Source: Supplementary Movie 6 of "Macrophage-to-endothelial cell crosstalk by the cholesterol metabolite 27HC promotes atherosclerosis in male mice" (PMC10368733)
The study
The authors use mice with cell-type-specific gene deletions, and cultured human aortic endothelial cells, to ask whether and how 27HC, made from cholesterol by the enzyme cyp27a1 and a ligand of estrogen receptor alpha (ERα), affects endothelial cells and atherosclerosis.

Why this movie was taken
It is one of four conditions filmed the same way: control (ERα fl/fl) mice or mice lacking ERα selectively in endothelial cells (ERαΔEC), each given vehicle or 27HC. This one is an ERαΔEC male, 4 weeks old, given 27HC (20 mg/kg) under the skin daily for 3 days. On day 4 rhodamine-6G was injected to label leukocytes, shown here in green, and the exposed mesentery of the anaesthetised mouse was filmed by intravital microscopy (400x). Single panel, 451 frames, showing mesenteric microvasculature. No clock or scale bar is seen in the first and last frames; the frame interval is not stated.

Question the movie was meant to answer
How do labelled leukocytes move along or adhere to the vessel wall in a 27HC-treated mouse lacking endothelial ERα?

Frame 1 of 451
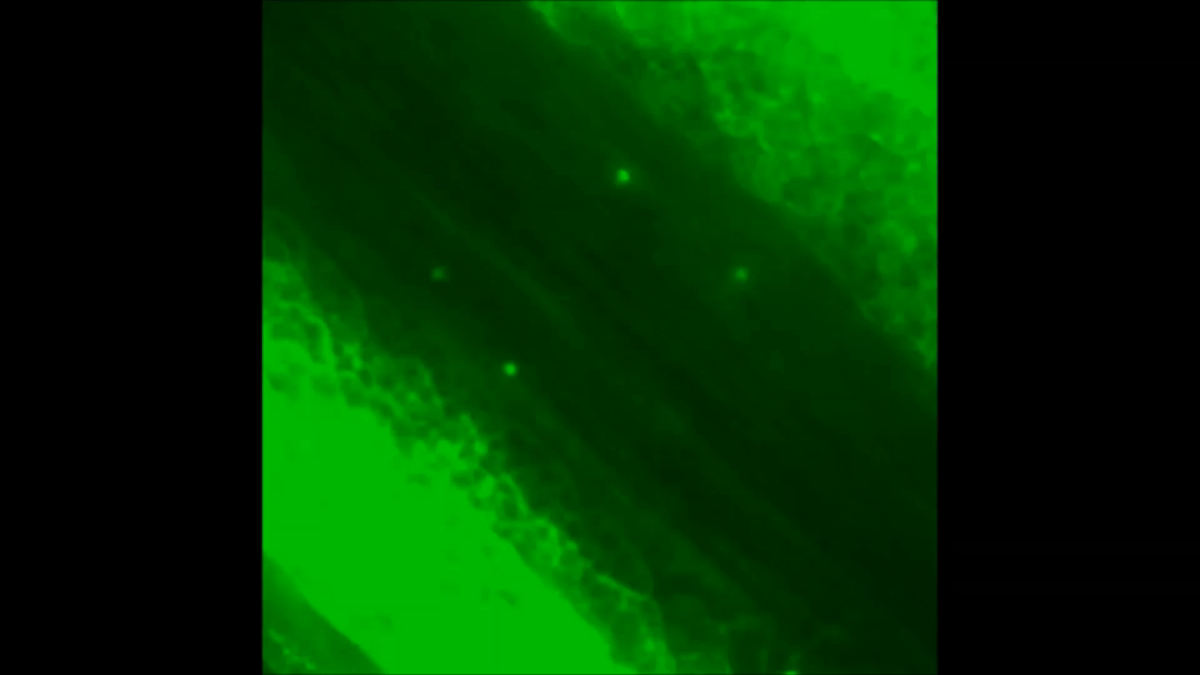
A mesenteric vessel, most likely a venule, crosses the field as a wide dark lumen, because red cells and plasma carry little rhodamine-6G, a dye that accumulates in the mitochondria of leukocytes and of other cells. The strongly stained tissue on both sides is probably perivascular fat and connective tissue, perhaps with a companion vessel.

In such venules, most leukocytes are swept along in the stream. Some are captured when endothelial P- and E-selectin bind their glycoprotein ligands, and these cells roll slowly along the wall. Chemokine signals can then activate their integrins, which hold them firmly on endothelial ICAM-1 and VCAM-1. The experiment asks whether 27HC still promotes these contacts when the endothelium lacks ERα; leukocytes and other cells keep the receptor.

At this moment the wall carries few leukocytes. Four compact, round cells lie scattered over the lumen, one of them faint and probably out of focus, and another sits at the edge of the field. Their sharp outlines suggest they moved little during the exposure, as rolling or adherent cells would, while faint streaks along the vessel axis probably come from free-flowing cells. One frame cannot separate rolling from arrest; that depends on which cells hold their place.

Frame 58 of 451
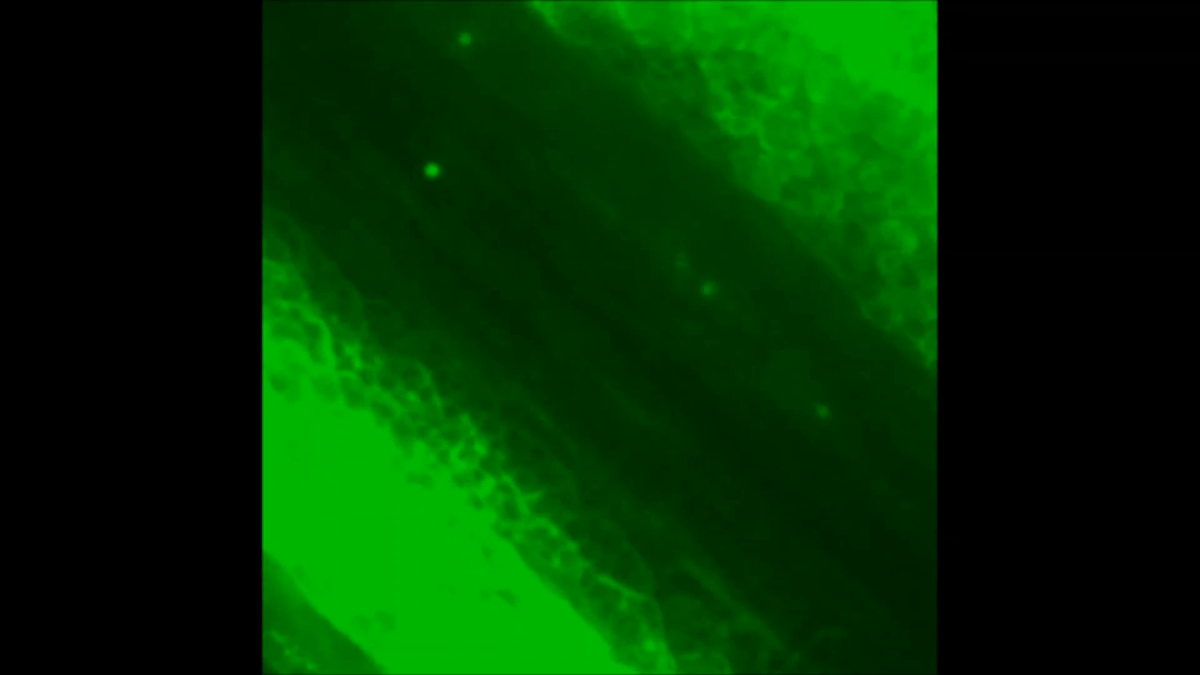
The leukocytes on this wall are rolling, and none arrests: every cell from the first frame has left its place. Along the venule, individual cells can be followed moving downstream. One rushes about ten cell diameters in its first nine frames, then brakes to four and to about three per ten frames, as if gaining bonds with the wall, and is lost from view near frame 40, perhaps detached. Its neighbour keeps a steadier five until it nears the edge of the field. A dim cell at the opposite wall margin is slower still, creeping about four to five diameters in 19 frames, and two newcomers upstream roll at about four per ten. Faint streaks show other cells passing much faster, so the slow ones are probably held back by the wall rather than drifting in the stream.

The likely mechanism is selectin bonds forming at a cell's leading side as others break behind it. The different speeds would reflect how many bonds each cell keeps. Integrins have not visibly locked any cell in place, but whether losing endothelial ERα explains this requires the other three conditions.

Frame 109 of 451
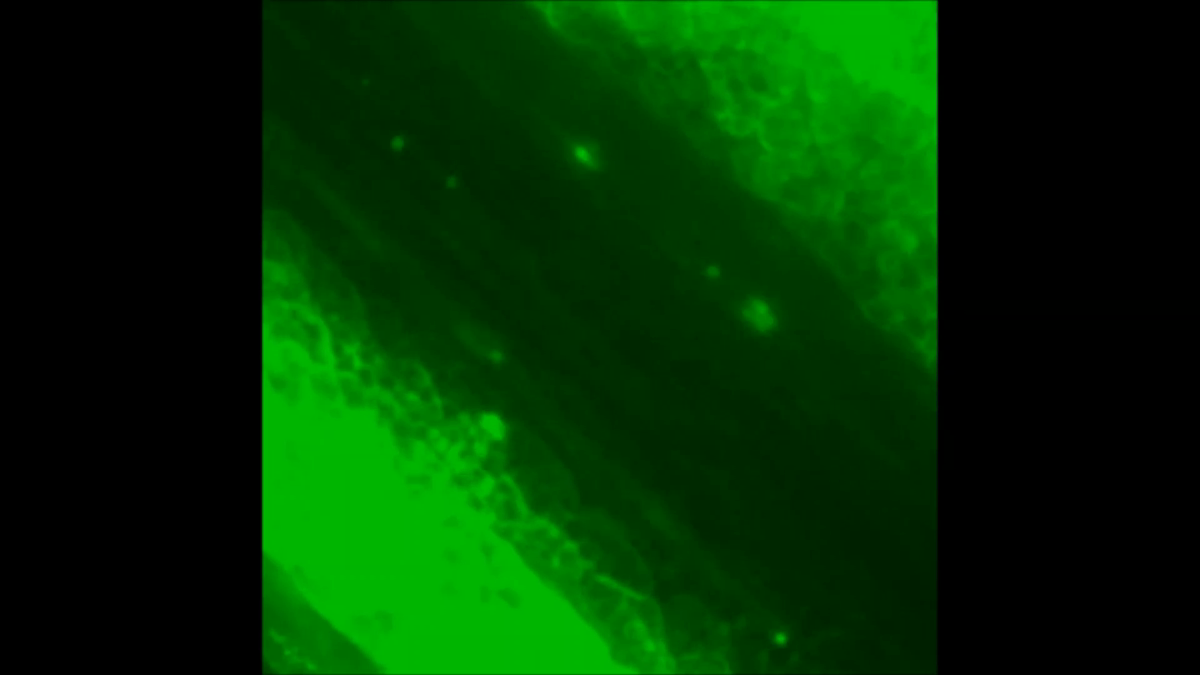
Leukocytes keep rolling without arresting, and several now travel close together. Behind the first of the two newcomers from frame 58, others follow along one side of the venule and form two loose pairs. Both pairs move downstream at about four to six cell diameters per ten frames. The leading pair's gap widens and then closes to contact, while the trailing cells change places around each other. By now the leaders form a larger, blurred group, possibly joined by a trailing cell. The second newcomer rolls a little way and is then lost from view, probably released into the stream.

Uneven spacing fits bonds breaking at different moments in each cell. The grouping may be chance, shared favourable endothelium, or secondary capture, in which L-selectin on one leukocyte binds PSGL-1 on another; the movie cannot distinguish these.

The slow roller at the opposite wall margin skips about four diameters between frames 62 and 67, creeps on and is gone by about frame 78. A large bright body, perhaps clustered leukocytes, then follows the same margin: it can be traced rolling in from upstream since about frame 92, at three to four diameters per ten frames, so it is slowed rather than fixed there. More leukocytes occupy the lumen than at frame 58.

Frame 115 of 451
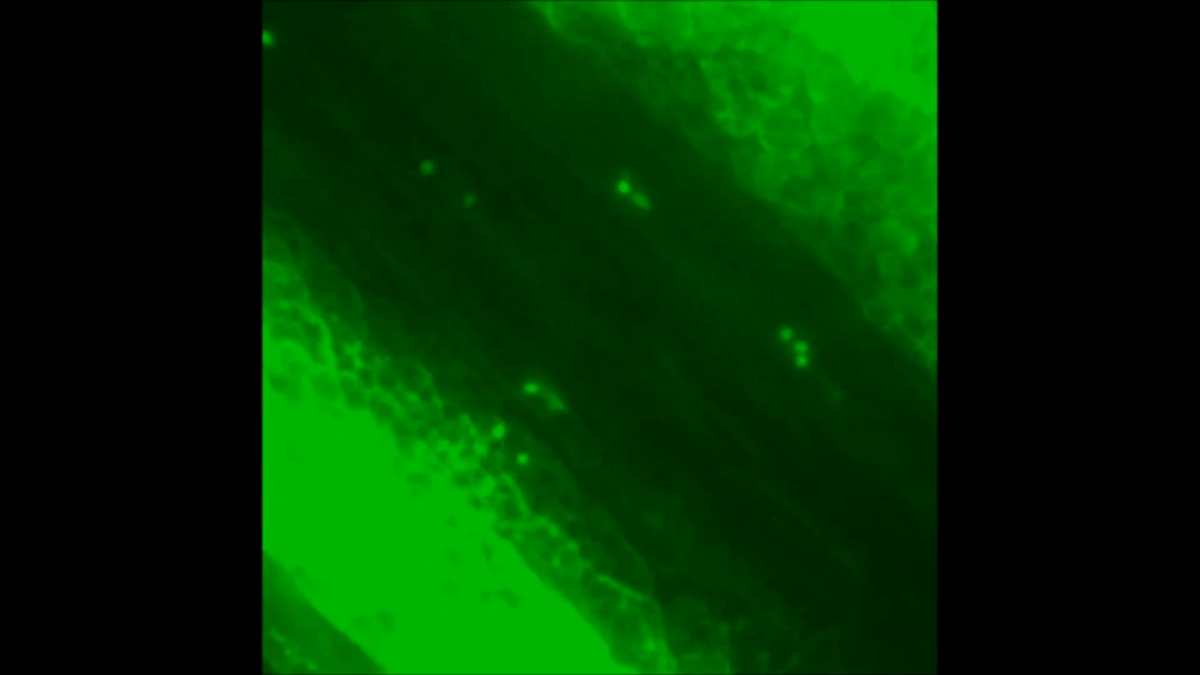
Rolling is stop-and-go here, and firm arrest is still absent. The blurred leading group resolves into three leukocytes, two touching side by side and one behind. These and the following pair advance quickly at first, then creep about half a cell diameter per frame. The touching leaders turn around each other while staying in contact, and the third closes on them. This fits the secondary capture raised earlier, or cells sharing the same slow flow near the wall.

The solitary cell behind the trio creeps for three frames, then leaves its place, probably as its last selectin bonds broke. A sharp cell with a short upstream tail appears briefly in midstream, probably a fast cell making a brief tether that did not hold.

The large body at the opposite wall now appears as two separated leukocytes, although the second may be a new arrival. Each shifts only about a cell diameter or less over the last five frames. They are the slowest cells seen, perhaps carrying more bonds or partial integrin engagement, but they are not stationary.

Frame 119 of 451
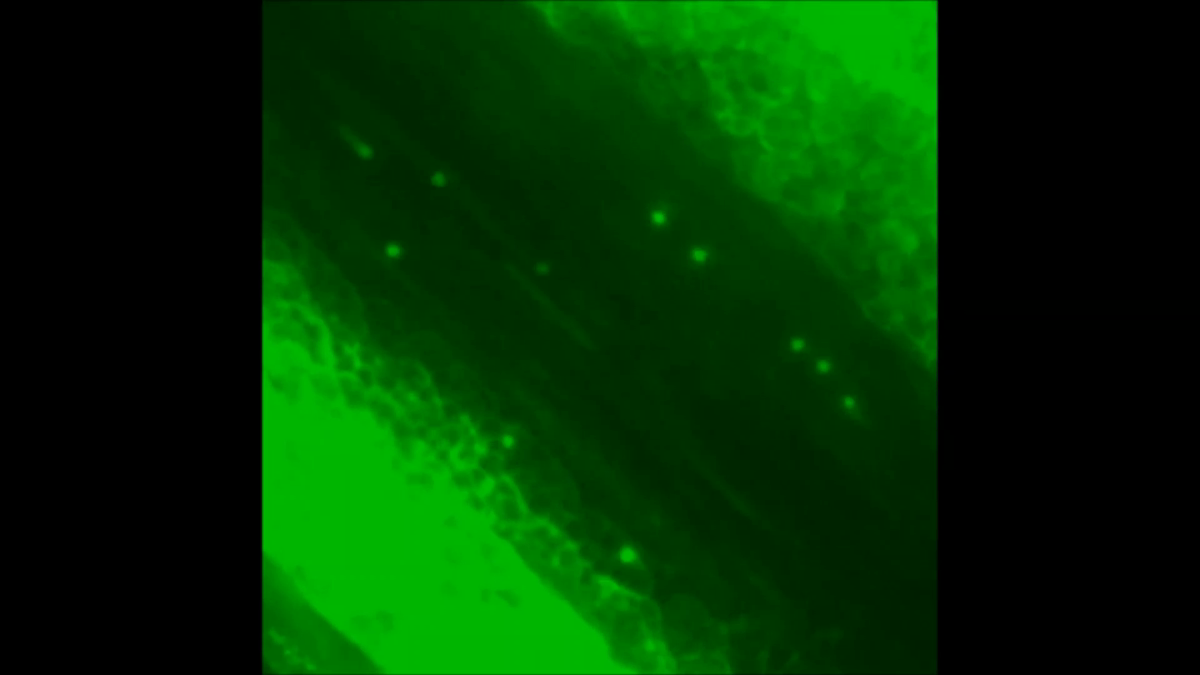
Rolling stays transient even at the opposite wall, where the slowest cells were. One creeps on by about a cell diameter. The other starts to creep, then leaves its place just as a bright leukocyte appears about eight cell diameters downstream, probably the same cell caught again after its bonds failed. This weakens the suggestion of partial integrin engagement: selectin bonds alone could explain such a slow roll and sudden release.

The same stop-and-go pattern occurs elsewhere. The touching leaders separate: the front one probably skips two to three diameters ahead and slows again, while its two companions creep one to two diameters. Any leukocyte-to-leukocyte contact was therefore brief. In the following pair, the front cell darts ahead and slows, letting the rear one begin to catch up.

A leukocyte near the opposite wall becomes a streak and is swept off, while others slow down upstream. The wall keeps capturing and releasing cells, with no firm arrest yet.

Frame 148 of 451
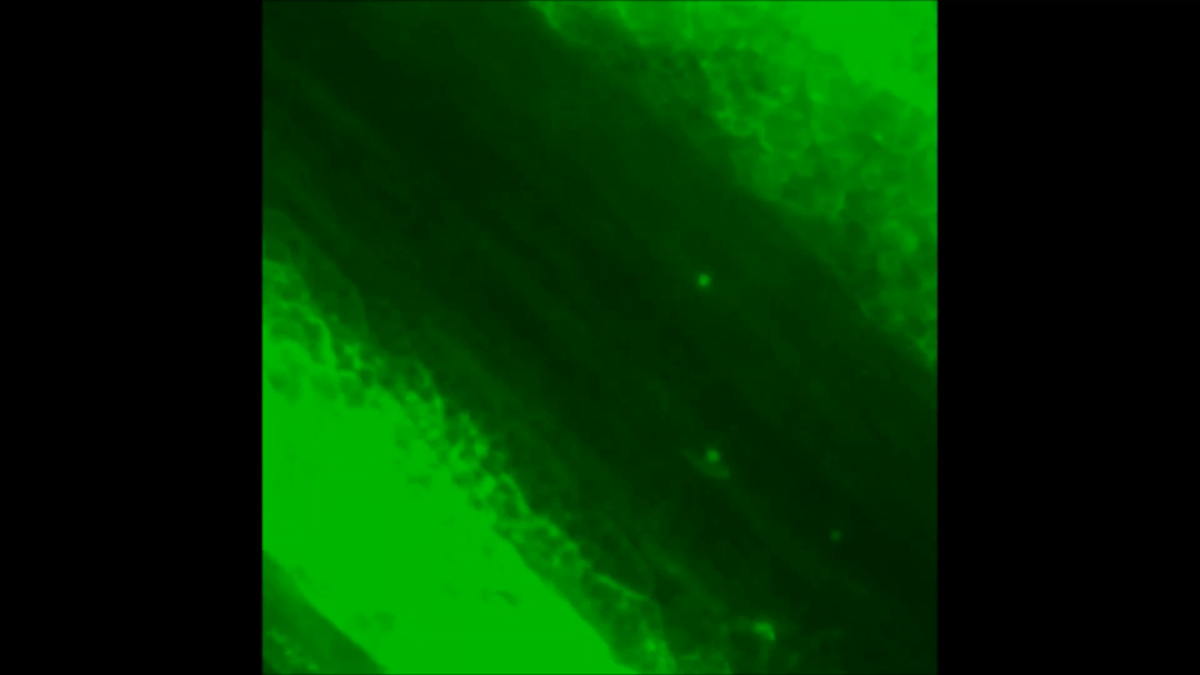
The venule wall empties almost as readily as it fills, because rolling without arrest leaves no lasting population of bound leukocytes. Eleven cells were visible at frame 119; only about four are now. The two slow cells by the opposite wall creep about a cell diameter, speed up, and are gone by frame 133. That fits selectin bonds breaking faster than they form and argues further against integrin locking. The trio and the pair behind it have also gone. Upstream, a solitary cell gradually quickens over about 15 frames, then disappears from its path.

New captures continue: two cells appear in midstream and creep roughly two diameters per five frames, and a bright body, perhaps a leukocyte, has arrived near the opposite wall. A fainter cell can probably be followed throughout, averaging nearly one diameter per frame, so its hold looks weaker.

Streaks show that flow continues. The crowding at frame 119 was therefore probably a passing burst of captures rather than progressive recruitment.

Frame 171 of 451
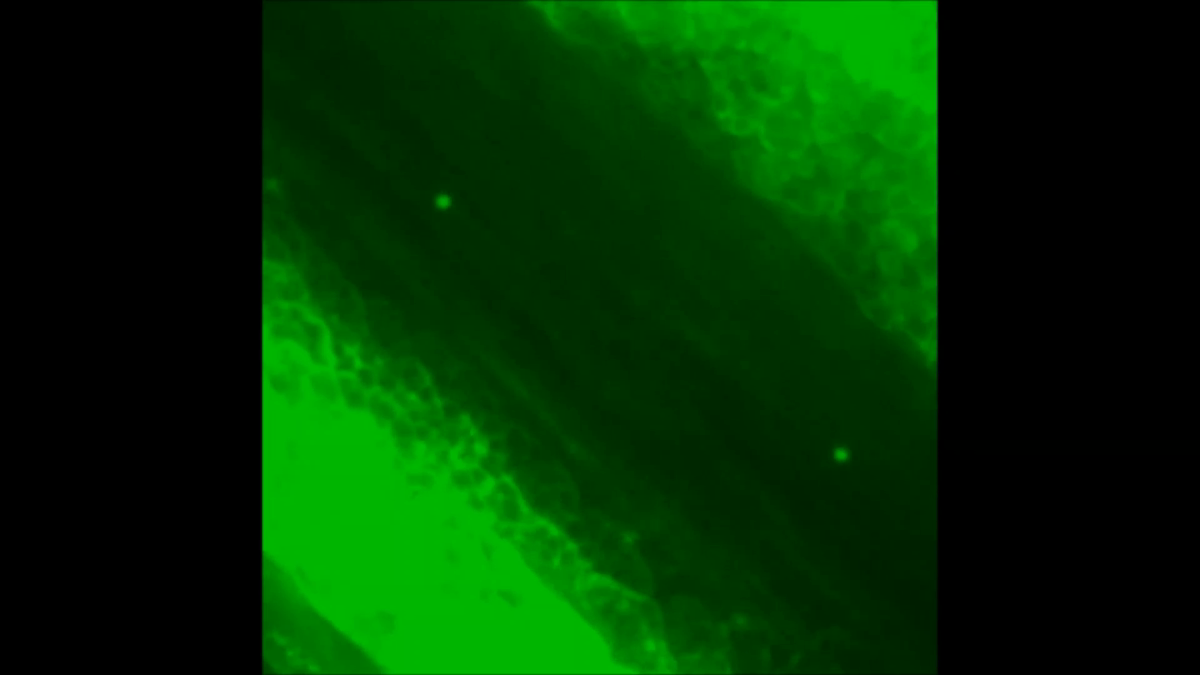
The venule keeps exchanging its rolling leukocytes, and none of the four seen at frame 148 is still in view. The bright body near the opposite wall is gone within four frames, so it was probably a brief capture, not an arrested cell.

One midstream leukocyte shows the cycle: it creeps about two diameters, skips roughly eight in the next four frames, slows to about one, then disappears. This fits bond failure, recapture and final release. Its neighbour creeps half to one diameter per four frames before it too is lost. That slow phase might involve partial integrin engagement, but the cell never stops, so selectin bonds suffice.

The fainter cell, earlier the faster roller, slows to one to one-and-a-half diameters per four frames, so its weaker hold was not a fixed property.

New captures include an upstream cell rolling evenly at about one diameter per four frames, while a dimmer cell beside the opposite wall moves two to three times faster. Capture therefore works, but firm arrest is still absent.

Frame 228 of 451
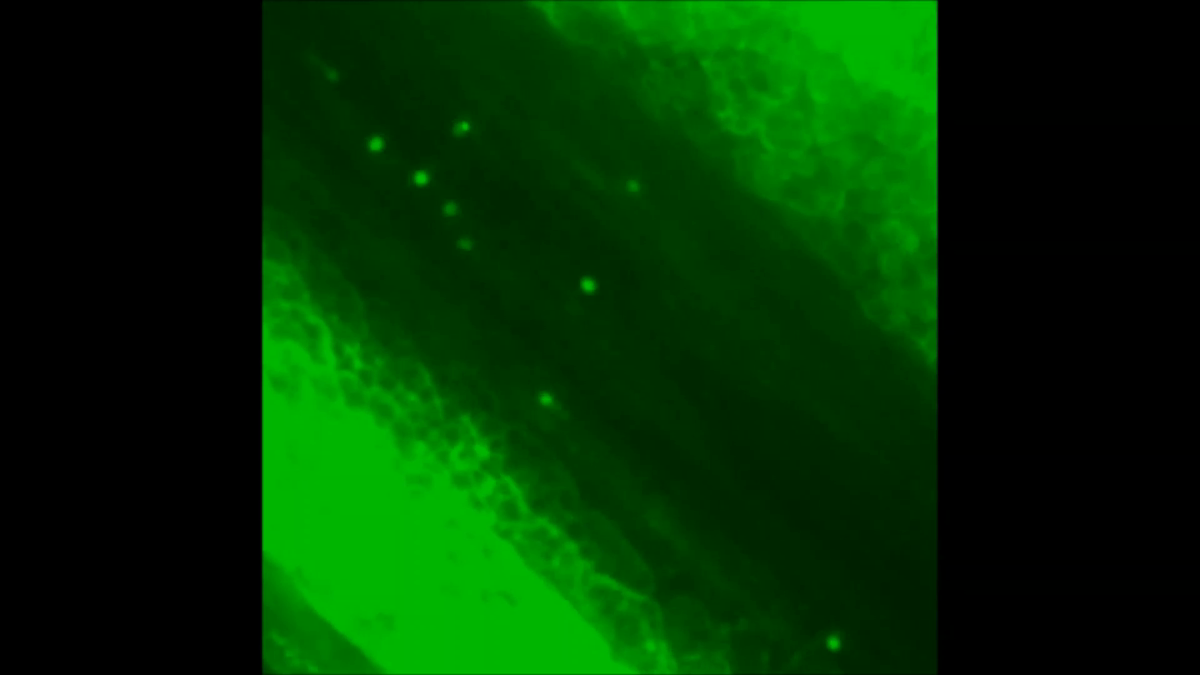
The venule fills again with rolling leukocytes while none arrests: about ten are visible now against two clear ones at frame 171, and neither of those holds its place. Most newcomers enter already slow from upstream, so much of this second burst was probably captured outside the field. Two others enter in turn at the downstream end by a curved path that first cuts across the venule's axis, as the cell at the field's edge in frame 1 did, so a side branch probably joins there.

A dim cell rolls for nearly 40 frames at about four to six diameters per ten frames, and one beside the opposite wall keeps a similar pace until lost. Another slows from six or seven to four to two or three, as if gaining selectin bonds, but keeps moving. Two dim cells travel together at about three, change places, then separate, again suggesting loose, temporary companionship.

A large irregular body creeps along the opposite wall margin from about frame 201, four to five diameters per ten frames. It then comes apart: its leading part quickens and probably reappears about eight diameters downstream at frame 228, while the trailing part stays behind and creeps on. It is best read as a few leukocytes rolling close together, not one arrested cell.

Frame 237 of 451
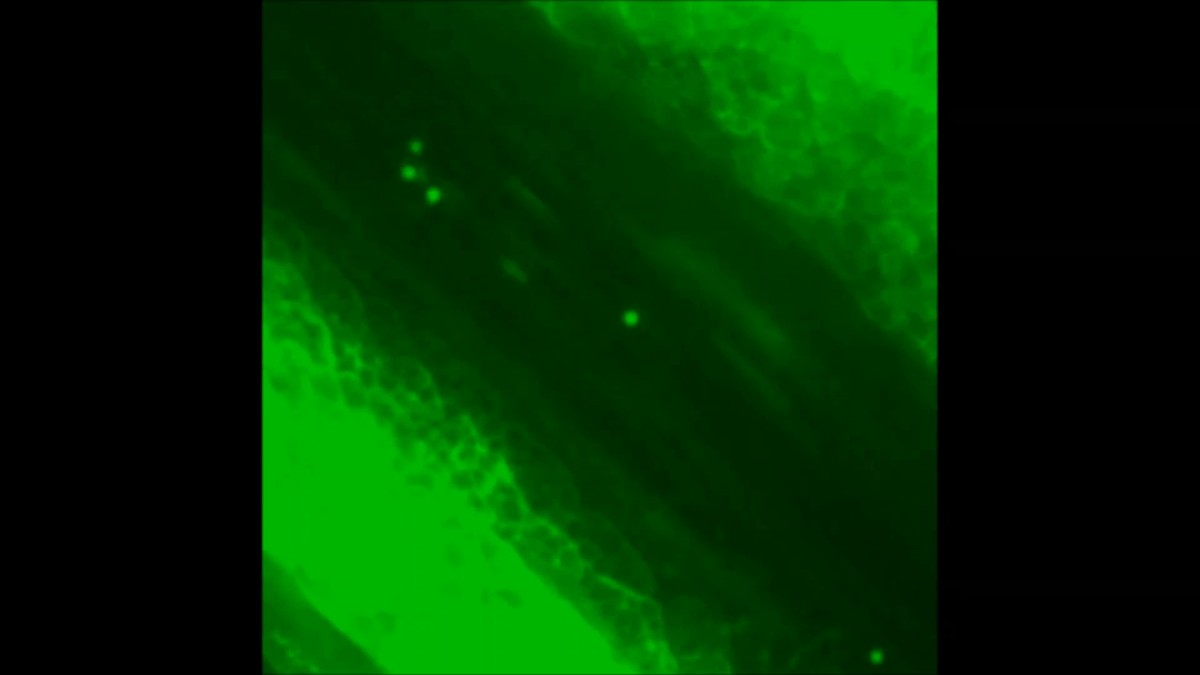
The venule sorts its rolling leukocytes by how well the wall holds them: the loosely held are shed while the slow ones bunch up, still without firm arrest. Of ten cells at frame 228, five remain sharply outlined. One near the wall is gone within a frame, another is lost after frame 231, and two that had been creeping now probably appear as streaks or have left.

The slowest midstream leukocyte advances only about one and a half diameters in nine frames, and the body left behind at the opposite wall margin is nearly as slow. The cell behind that leukocyte makes about three, and a dimmer one rolls quickly, then brakes sharply as it draws alongside, so the three now form a compact group. Different bond strengths would produce such bunching without secondary capture, although the late braking could reflect contact as well as new selectin bonds.

The cell farthest downstream skips about two diameters, holds its place for roughly two frames, then creeps on. This pause is too brief to show integrin-mediated arrest, the more so because the movie's frames are not evenly spaced in time.

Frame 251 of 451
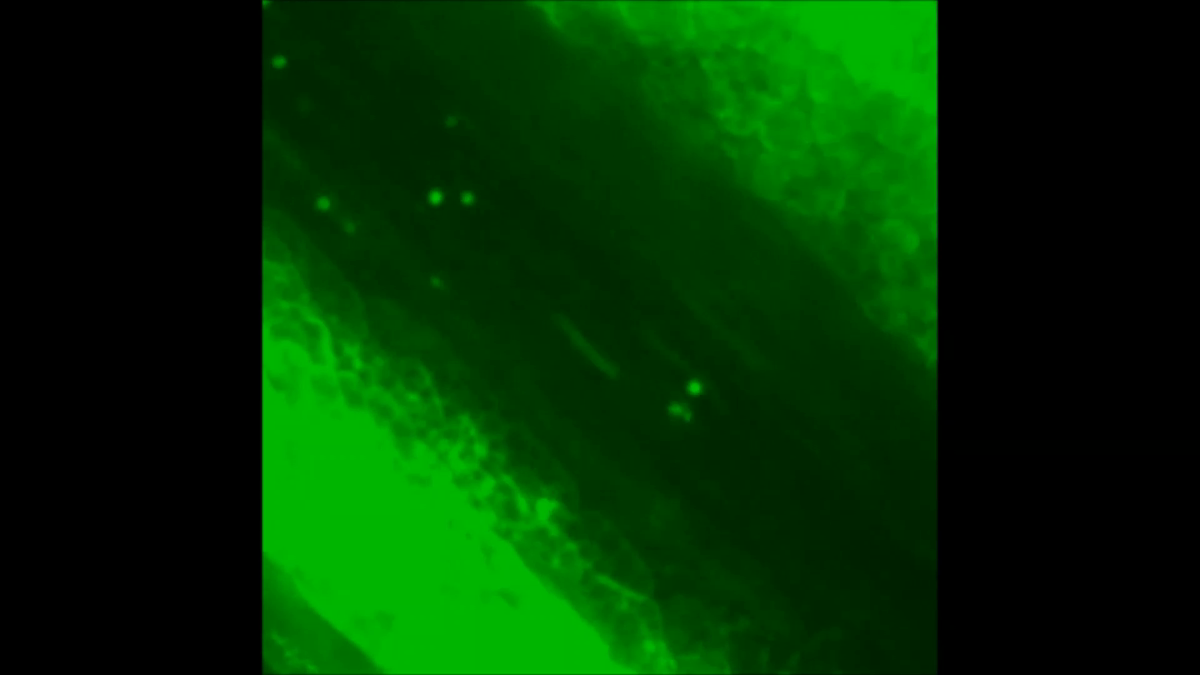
The slowest rollers change places, so a strong hold on the wall is a temporary state of a leukocyte, not a fixed trait. The front cell of the compact group, the slowest before, creeps about two and a half diameters in nine frames, covers more than three in the next three, then is gone by frame 251; a streak ahead may be that cell released. The one behind it is now slowest, moving just over two diameters, while the dimmer cell makes nearly five and overtakes it. The late braking was therefore not lasting contact.

Midstream, a dim newcomer gains about four diameters on a slower cell and draws level, about two diameters to its side, so different rolling speeds suffice without secondary capture.

A large bright body, probably one or more leukocytes, creeps along one wall margin and is not arrested. The cell farthest downstream leaves the field, and several upstream arrivals bring the count to about nine: another refill, still without firm arrest.

